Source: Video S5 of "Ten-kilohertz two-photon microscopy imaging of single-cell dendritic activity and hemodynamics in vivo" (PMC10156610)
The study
The authors build a two-photon microscope that combines fast acousto-optic deflector (AOD) scanning of small fields with resonant-galvo scanning of large fields, and test it on dendritic calcium signals and blood flow in the cortex of living, head-fixed mice.

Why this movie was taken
It is part of the blood flow test. A small field on one blood vessel, in auditory cortex as far as the text indicates, is filmed in AOD mode without any dye. The single grey channel is autofluorescence, a weak signal excited at 920 nm and attributed to red blood cells; plasma is not labelled. Acquisition was 5000 frames per second (0.2 ms per frame), slowed to 100 fps for display; many frames in the file appear to be repeats. The listed pixel size for this mode is 0.133 µm, so the field is about 11 x 33 µm. Vessel diameter, and whether the mouse was awake or anaesthetised, are not stated for this movie. No clock or scale bar is evident.

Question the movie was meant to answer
What can be seen of blood cells and their movement in an unlabelled vessel at this frame rate?

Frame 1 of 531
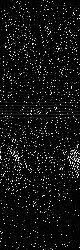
The system is a blood vessel in the cortex of a living mouse: an endothelial tube carrying red cells suspended in plasma. Mouse red cells are flexible discs about 6 µm across. They deliver oxygen while the heart drives them forward, and they deform under shear and where the lumen is narrow. In cortical capillaries of awake mice, median speeds are about 0.5-1.4 mm/s, and arterioles are much faster [PMC9191662]. Here the cells' weak intrinsic emission, whose molecular source is not established by this movie, stands in for a dye. The test is whether individual cells can be followed. At 1 mm/s a cell would move only about 0.2 µm between acquisitions, so it should be nearly frozen in each.

In this first frame, so few photons arrive in 0.2 ms that the blood appears as scattered single detections. Emission is concentrated in one compact patch, about 4 µm long and cut off by the side of the field, with a weaker, looser patch across from it. Either could be part of a red cell, but a fixed autofluorescent deposit in or beside the wall would look similar. The dim end of the field is no clue to the lumen: the same dimming appears in companion recordings, even over tissue beside the vessel, so it belongs to the scan. No wall is resolved, and flow cannot be judged until a patch moves.

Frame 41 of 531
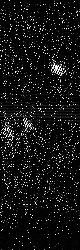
Blood is flowing through the field, away from the dim end, in several lanes at unlike speeds. The compact patch of frame 1 can be followed obliquely until it leaves at the opposite end around frame 18. That rules out the fixed deposit for this patch and shows a moving blood cell. It covers about 1.3 µm per file frame. No two successive frames repeat, so at 0.2 ms each it travels at about 6.5 mm/s.

The weaker patch across from it moves faster, about 1.9 µm per frame. Later cells near frames 22-30 and 33-41 cover about 2.0 and 1.7, or 8.5-10 mm/s. My 1 mm/s benchmark was therefore too slow here, and the flow better suits an arteriole or larger venule than a typical capillary. Cells side by side at different speeds fit laminar flow, in which cells nearer the wall are known to lag. By frame 41 patches again sit next to one another in separate lanes.

The patches are sparse and only about 2-4 µm across, and around frame 21 none is seen. Blood in such vessels is normally crowded with red cells, so perhaps only a subset emits strongly or crosses the focal plane; platelets or white cells remain possible.

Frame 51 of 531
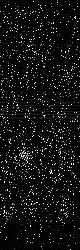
Blood keeps streaming away from the dim end, now followed closely enough to time. Two bright cells in separate lanes each advance about 1.7-1.8 µm per 0.2 ms frame, or about 9 mm/s. This is faster than the first cell's 6.5 mm/s and close to its neighbour's speed, so lanes rather than mistakes in matching probably explain the spread. The speed fits an arteriole better than a capillary and makes a venule less likely. Two milliseconds is far too short to sample a mouse heartbeat, so pulsation cannot be judged.

The leading cell stays compact and bright until it passes out through the exit end at frame 45-46. The patch then glimpsed at the extreme dim edge is the same cell wrapped round by the scan, not a new arrival. The cell along the side leaves across the side edge. A lull without compact patches follows, then dimmer, broader ones appear, including one mid-field now. Bright cells thus pass irregularly; the lull need not mean a gap in blood, since weakly emitting or out-of-focus cells would be missed.

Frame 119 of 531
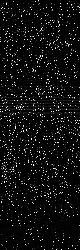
Bright cells keep passing irregularly rather than as a steady train. Two lie close together near one side at frame 62, with a brighter one farther upstream against the opposite side. A single compact cell stands out at frame 74, looser clusters at 85, little at 96, one modest patch at 108 and no distinct cell now. Cells followed between these moments cover about 1.8-2.1 µm per frame, or 9-10.5 mm/s, so flow carries on through the lulls without any clear change. The interval lasts about 14 ms, still well short of a mouse heartbeat.

The diffuse emission between bright cells persists. In a wider companion recording, apparently of the same vessel, such diffuse emission is about 1.6 times stronger over the lumen than over the tissue beside it. Much of it therefore probably comes from blood, in red cells that are out of focus or weakly emitting, and the current lull does not show an empty lumen.

That recording also shows a vessel about 17 µm wide where it is clearest, wider than this 11 µm field, which explains why several lanes fit and no wall is seen.

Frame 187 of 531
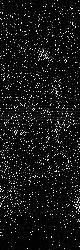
Red cells, or whichever blood cells emit strongly enough to see, are still passing singly or in small groups, with a fresh burst after the lull. A bright, elongated body enters at frame 121 and separates within a few frames into two parts about 2.5 µm apart, moving at roughly 2.4 µm per frame. A loose cluster and a side patch appear at frame 153, then a compact, oblique body about 4 µm long near the exit end at 164. A bright cell hugs the side at 166-171, only a faint side patch shows at 176, and by 187 three sit in separate positions, supporting several lanes.

The side patch of 153 can be followed frame by frame into the oblique body of 164, at about 2.0 µm per frame. It is faint and loose at first and brightens only after 160, probably as it comes into focus. The body could be a red cell disc cut at a tilt, since shear is known to turn and deform these cells, but two close cells would look similar.

Flow between frames 101 and 160 averages about 10-11 mm/s, slightly faster than the earlier 9. A different mix of lanes could account for that. Only about 37 ms have passed, too little to judge pulsation.

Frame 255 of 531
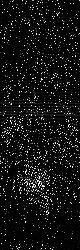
Blood cells keep crossing the focal plane irregularly, and now the largest body so far is in view, with its densest part near the upstream, dim end. Before it come a compact cell mid-field at frame 198, patches along both sides at 210, a small bright cell nearer the exit at 221, two separated patches upstream at 232, and no distinct cell at 244. The cells of 198, 221 and 232, followed over seven or more frames, each cover about 2.1-2.3 µm per frame, or 10.5-11.5 mm/s. That is somewhat faster than the roughly 9 mm/s of the first 20 ms, though cells at other depths could account for the difference.

The new body spans roughly 5 by 7 µm, with a loose oblique extension. That is close to a whole mouse red cell, so the smaller patches may be tilted or partly focused cells. Two or three overlapping cells would look much the same, and a white cell is possible, though nothing here shows a nucleus or slow rolling along a wall.

About 51 ms have now elapsed, perhaps half a typical mouse heartbeat; pulsation remains unresolved.

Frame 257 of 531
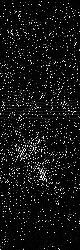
Two blood cells, rather than one large one, are probably being carried together toward the exit end. The big body of frame 255 separates into a broad leading part and a compact trailing one about 2 µm wide. Both move roughly 4 µm in two frames and stay about 4 µm apart, which suggests neighbouring cells in similar streamlines. This weakens my frame 255 reading of a nearly whole red cell, although two bright portions of one tilted or folded cell remain possible. A white cell rolling on the wall is ruled out in practice, since rolling is known to be far slower.

The step of about 2.1 µm per frame, or nearly 11 mm/s, matches the cells just before and again favours an arteriole. It is somewhat faster than the 1.7-1.9 µm of the earliest well-followed cells. Arterioles are known to speed up with each heartbeat [PMC9191662], but cells nearer the axis would also be faster, so a pulse is only a possibility. The leading part looks more oblique by the end, perhaps as the cell tilts or deforms in shear, but so few photons leave its outline uncertain.

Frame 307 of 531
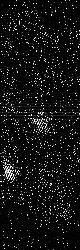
Blood cells go on crossing the focal plane in several lanes, ending with three at once: a bright compact one about 2 by 3 µm against one side, a looser one mid-field, and a faint one upstream across from them. Their different brightness probably reflects depth and tilt, since only a thin slice of a multi-lane vessel is in focus; differing intrinsic emission is also possible.

A broad-and-compact pair at frame 265 resembles that of 257 but sits slightly upstream, so it is a new pair. Its leader can be followed at about 2.05 µm per frame to the exit near 274, while its partner fades around 270. After a fainter stretch, a cell brightens steadily from 286 and nears the exit by 295 at only 1.4 µm per frame, about 7 mm/s. A larger body that enters upstream at 293 meanwhile moves at 1.9, about 9.6 mm/s, and loosens by 299. Such unequal neighbours fit laminar flow, with the slower cell probably nearer the wall in depth.

Average speed is about 9 mm/s around 280-300, below the nearly 11 mm/s near frame 240. Some of that fall may be the slow lane, so a change in bulk flow is unproven. About 61 ms have passed.

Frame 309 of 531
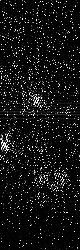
Blood cells in three lanes are being carried along together, but not at quite the same speed. The bright cell near the side advances about 1.9 µm per frame, while the mid-field one covers about 1.6 µm, so the gap between them shrinks by roughly 0.8 µm. At 0.2 ms per frame, these are about 9.5 and 8 mm/s. The same difference holds from frame 305. Laminar flow is known to be faster nearer a vessel's axis, so the mid-field cell may lie nearer the wall in depth.

Both cells drift obliquely, and the side cell is now clipped by the field edge. That edge is therefore not the wall, as expected for a field narrower than the lumen.

The faint upstream cell brightens into a broad body, then two patches about 2.4 µm apart, moving at roughly 2 µm or slightly more per frame. Two cells coming into focus fit best; one tilting disc could look similar.

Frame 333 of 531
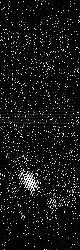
Blood keeps flowing toward the exit end at a nearly constant average speed. The central cell of frame 309 can be followed to a compact oblique patch about 7.3 µm downstream at 313, or 1.8-1.9 µm per frame. It now matches the side cell, having lagged it until 309. A cell can change speed as it shifts between streamlines, though its changing outline may also displace its centre. The upstream pair fades to a loose cluster as the cells presumably leave focus. A new cell near one side at 317 fits a smaller patch 7.6 µm farther along at 321, again about 1.9 µm per frame.

No distinct cell is seen at 325 or 329, then a bright oblique body about 4 µm long appears at 333, with a fainter companion upstream. The body is faint at 331 and bright by 332. At the same speed it should already have been inside the dim end at 329, yet nothing stood out there. The dimming is the same in other recordings, so this end detects cells poorly and does not show an absence of blood; a cell moving into focus is also possible. About 66 ms have elapsed.

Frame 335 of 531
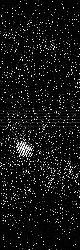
Flow carries the bright blood cell of frame 333 toward the exit end at a steady pace. It advances about 2.1 µm in each of two steps while drifting slightly sideways, or about 10.7 mm/s at 0.2 ms per frame. As it goes, its oblique outline shortens from nearly 4 µm to a compact patch about 2.4 by 2.1 µm. The cell has probably tilted or partly left the focal plane; deformation in shear would look similar.

Its dimmer upstream companion travels the same way but spreads into a loose cluster, with another loose patch alongside. These appear to cover only about 1.5 µm per frame, so the bright cell pulls ahead by roughly 1 µm. Defocused cells in slower lanes nearer the wall would fit, since laminar flow is known to be slower there and unequal neighbours were seen at 286-296 and 305-309. The loose patches' centres are too uncertain to add a firm case.

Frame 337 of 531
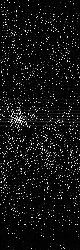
Flow keeps carrying the bright blood cell toward the exit end at an essentially unchanged pace: about 2.2 µm, then 1.9-2.0 µm, per file frame, still drifting slightly toward the nearer side. The cell stays compact at 336, about 2.3 µm across, then becomes looser and dimmer by 337 without slowing.

Such a quick fade, over only about 2 µm of travel, probably reflects the cell turning in shear, moving obliquely out of the thin focal slice, or both. With so few photons, these cannot be separated, and a real loss of emission seems less likely.

The fainter cells follow. The one along the opposite side advances about 2.2 µm by 336, then is no longer distinct. The mid-field cluster covers roughly 3.6 µm over two frames, though its centre is uncertain. These steps nearly match the bright cell's, so the slower lanes I suggested at frame 335 lose support, and uncertain centres of loose patches are the simpler explanation.

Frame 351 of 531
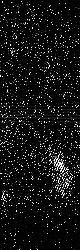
Blood flow now carries in the clearest candidate so far for a red cell seen nearly edge-on. By frame 349 a long, oblique body has entered from the dim end near one side, and by 351 it is brighter, about 6-7 µm long and 2 µm wide. That fits the known diameter and thickness of a mouse red cell disc, and its long axis runs roughly along the slanted path of other cells, as expected if shear aligns it with flow. Two cells end to end remain possible, since the leading part is brighter.

The earlier bright cell moves about 1.9 µm per frame to 339, then is lost near the side edge. After a lull, a faint cell enters at 344, sharpens by 346 and loosens by 349, also at about 1.9 µm per frame. The long body moves at roughly 1.7-2.1. Flow is thus unchanged, while each cell's visibility varies, probably with tilt and depth. If every frame is new, about 70 ms have elapsed.

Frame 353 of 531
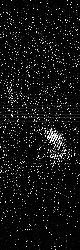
Flow carries the long body of frame 351 onward while its outline changes, as a cell turning or bending in shear would. Its bright leading part advances about 1.7 µm in each step, roughly 8.7 mm/s if each frame is a new 0.2 ms acquisition, while its trailing edge covers slightly over 2 µm. The body therefore shortens from about 6.5 to 5 µm; the front brightens and broadens, and the rear loosens into a hook bent back toward mid-field.

This weakens my frame 351 reading of a flat disc seen edge-on and aligned with flow, since the bright front now lies clearly oblique to its path. A folded or tilting red cell would fit, as would two neighbouring cells with the rear one catching up and losing focus.

The small cell along the opposite side probably moves about 1.7 µm by 352, then is lost. Bulk flow shows no clear change.

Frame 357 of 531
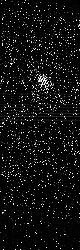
Steady flow carries the bright body of frame 353 another 7.7 µm toward the exit end, about 1.9 µm per file frame, or 9.7 mm/s if each is a new 0.2 ms acquisition. Its front stays oblique to the path but shortens from about 3 µm at 354-355 to a compact, dimmer 2.3 µm patch by 357, probably as the cell tilts or leaves the thin focal slice.

The rear also fades, yet until 356 it keeps about 2.3 µm behind the front while shifting sideways relative to it, from beneath one flank toward the other. This weakens my frame 353 idea of a rear cell catching up. Rotation or folding of one red cell in shear would fit, as would two neighbours in slightly diverging streamlines; no membrane is resolved to tell them apart.

My frame 353 note probably lost the side cell too early: a loose patch there moves about 1.8 µm from 353 to 354 before becoming indistinct.

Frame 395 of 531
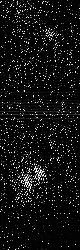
Flow keeps bringing blood cells through irregularly, and after a mostly faint stretch it delivers another large, bright body. Once the cell of frame 357 has gone, a clipped patch lies against one side at 363, a looser cell about 2-3 µm across shows at 370, and only faint clusters at 376 and 382. Both the side patch and the 370 cell move at about 1.7 µm per frame.

The new body, near the dim end, has two bright lobes about 2 µm apart and a loose tail, roughly 5-6 µm in all. At 1.9 µm per frame it would still have been outside the field at 389, so a fresh arrival fits. It could be two adjoining cells or one folded or tilted red cell. The lobes seem too close for the opposite rims of a flat mouse disc cut across.

The small patch near the exit is the cell seen at 389: it can be followed through every frame from 387, at only about 1.4 µm per frame, or 7 mm/s. The two-lobed body behind it moves faster, at about 1.8 since it appeared. This is not a slowing of the whole stream but probably a slower lane nearer the wall, as for the cell of 286-296. About 79 ms have elapsed, and pulsation remains unresolved.

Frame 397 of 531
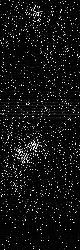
Flow carries the two-lobed body of frame 395 and the small cell ahead of it toward the exit. The lobes advance about 1.7-1.9 µm per file frame, or roughly 9 mm/s at 0.2 ms each. The small cell covers about 1.7 µm in each of these two steps, somewhat more than its 1.4 average since 387. Its last steps near the exit may reflect a real gain in speed or a shifting centre as it loosens.

The lobes stay about 2 µm apart, so they are held together or share closely matched streamlines. They are sharpest at 396, as two roughly parallel bars lying obliquely across the path with a darker gap between, then dim by 397. Two discs side by side, seen nearly edge-on, would fit the spacing, since a mouse red cell is about 2 µm thick; a single folded cell would look similar. The loose tail of 395 thins to scattered detections, probably as part of the body, or a third cell, leaves focus.

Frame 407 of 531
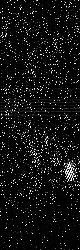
Steady flow carries the two-lobed body of frame 397 on and brings in a new group of blood cells behind it. The body advances about 1.7-1.9 µm per file frame. Its lobes stay roughly 2 µm apart to 399, close to little over 1 µm at 400, then fade into one loose patch by 402. That convergence suits a single folded cell turning in shear slightly better than frame 397's side-by-side discs, but two cells rotating past each other would look similar.

By 404 a compact cell is mid-field and another is just entering at the side edge. Both move about 1.7-2.1 µm per frame, yet the first spreads and dims by 407 while the other brightens into a dense patch about 1.5 by 2.6 µm. Neighbours at matching speed changing in opposite ways indicates that each cell's own tilt or depth, rather than a shift of the tissue or focus, probably sets its visibility. Neither stood out at 402, again suggesting poor detection near the dim end. Bulk flow is unchanged.

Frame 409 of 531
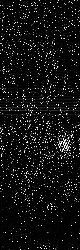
Flow carries the dense blood cell of frame 407 toward the exit end at an unchanged average pace: about 2.0 µm, then 1.7 µm per file frame, or roughly 9.5 mm/s if each is a new 0.2 ms acquisition. The difference between the two steps is within the uncertainty of a patch with so few photons. The cell also moves obliquely inward from the side edge where it entered, so its streamline is slanted relative to the field.

The cell loosens at 408, and by 409 its core is a little shorter, about 2.2 µm, with a sparse fringe. This is probably tilt or a slight change of depth rather than a confirmed change of shape. The spread-out mid-field neighbour advances about 1.8 µm to 408, then merges with the diffuse emission, extending the opposite fates noted at 407. A faint cluster about 1 µm across appears near the dim end at 409; it could be another cell coming into view or a chance grouping of photons.

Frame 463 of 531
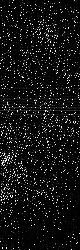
Blood cells keep passing irregularly, most often alone or in loose groups of two or three. The compact cell at frame 418 lies 3 µm upstream of frame 409's cell, so it is a new arrival, moving at about 2.0 µm per frame. The faint cluster of 409 should have been about 10 µm from the exit by then, but nothing distinct stands there.

A bright cell enters at 433 and becomes the trailing one of two patches about 4 µm apart at 436. It moves at about 2.0 µm per frame at first and loosens by 440. The two dimmer patches nearer the exit at 445 need not be the same pair advancing 1.2 µm per frame. The trailing 436 cell reaches the leading 445 position at about 1.7 µm per frame, though the loose stretch between leaves the match uncertain.

Little shows at 454. By 463 two patches again lie about 4 µm apart against one side, with loose emission reaching inward, probably from defocused neighbours, and a broad, diffuse cell is near the exit. The leading side patch moves at about 1.6 µm per frame. Averaged over the cells since 420, flow is nearer 8 mm/s than the earlier 9-11. That suggests mild slowing, but few cells were sampled and their depths are unknown. About 93 ms have elapsed, approaching one mouse heartbeat.

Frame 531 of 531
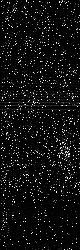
Blood cells are still crossing the focal plane irregularly in several lanes as the movie ends, on average more slowly than in its middle. A dense body enters around frame 468. At 474 two cells stand at different points along the path, and both move at only about 1.5 µm per frame, or 7.5 mm/s. A bright, compact cell follows near the dim end at 486 at about 2.0, with a small one near the exit. Only a loose patch shows at 497, and a clipped one at 508 creeps along the side at 1.3. A dense body about 2.5 µm across passes at 520 at 1.7, and a looser cell lies near the opposite side at 531. Because the 520 and 531 cells each lie upstream of the main patch before them, they must be new arrivals.

The leading side cell of 463 fades by about 467, so the faint cluster at the exit at 474 cannot be tied to it.

Average speed is about 8 mm/s here. A fall late in a heartbeat would fit an arteriole, where flow is known to follow the cardiac cycle [PMC9191662], but a larger share of cells in slow lanes would look the same, since one cell still reaches 10 mm/s. About 106 ms have passed, roughly one mouse heartbeat and too short to show a repeat. Single passages and fast flow are visible without dye, but cell identity and haematocrit remain unresolved and pulsation unproven.

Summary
Blood flows fast and in several lanes through a vessel in living mouse cortex, carrying cells whose weak intrinsic emission makes some of them visible. No two successive frames repeat, so at 0.2 ms each the movie lasts about 106 ms. Cells travelled away from the dim end throughout, mostly at 1.3-2.4 µm per frame, or about 6.5-12 mm/s in the image plane, averaging about 9. Cells present together often differed, for example 7 against 9-10 mm/s at 59 and 79 ms, as expected for slower lanes nearer the wall. A wider companion recording, apparently of the same vessel, shows a lumen about 17 µm across where it is clearest. With that speed, an arteriole is likelier than a capillary. Bright cells came irregularly, singly or in small groups: a large body at 51 ms, which soon separated into two parts, a compact cell at 67 ms, a long oblique body at 70 ms and a two-lobed one at 79 ms. Several changed outline or faded within a millisecond, probably by tilting, deforming or leaving focus. Lulls did not prove an empty lumen. Average speed was about 9 mm/s in the first 20 ms, 10-11 around 20-30 and 45-50 ms, and about 8 after 85 ms. This could be part of a heartbeat or a changing mix of lanes; one cycle cannot decide.

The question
The movie answers partly. Without dye, about 60 bright bodies can be followed across at least five frames, giving flow direction and speed: frames 1-18, 255-262, 330-341, 347-359 and 393-415 show this best. Frames 1-13, 286-301, 305-309 and 387-399 also show cells in separate lanes at different speeds. The movie does not establish which cells emit, since no membrane, nucleus or full disc is resolved, so red cells remain the authors' attribution. Haematocrit, true cell shape and lumen edges cannot be read either, because undetected cells and plasma look alike. The dim end belongs to the scan, since it recurs in other recordings and over tissue.

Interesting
First, bright bodies are sparse, although blood in such vessels is normally crowded. In the wider recording, diffuse emission is about 1.6 times stronger over the lumen than beside it, so most red cells may be out of focus or weakly emitting. The bright ones could be a subset such as reticulocytes, or white cells. I am confident of the sparseness, not its cause. Labelled red cells, a plasma dye and emission spectra would test it.

Second, cells change outline or fade within about 0.4-1 ms without slowing (335-337, 353-357), while neighbours change oppositely (404-407). This could be individual tumbling or folding in shear. I am moderately sure that the changes are cell-specific, less sure of deformation. Membrane-labelled cells imaged at two depths would separate rotation from loss of focus.

Third, paired bodies stay about 2-4 µm apart as they travel (122-126, 255-257, 395-399). They could be adjoining cells, transient aggregates or one folded cell. My confidence is low. Two-colour labelled red cells would show whether both parts belong to one cell, and comparing pair frequency with chance would test for aggregation.

Fourth, average speed rose and then fell over one heartbeat's length. Arterioles are known to keep pulsing in awake mice, while venules do so less [PMC9191662]. My confidence that this is a pulse is low to moderate. A recording of several heartbeats with an electrocardiogram would test it.

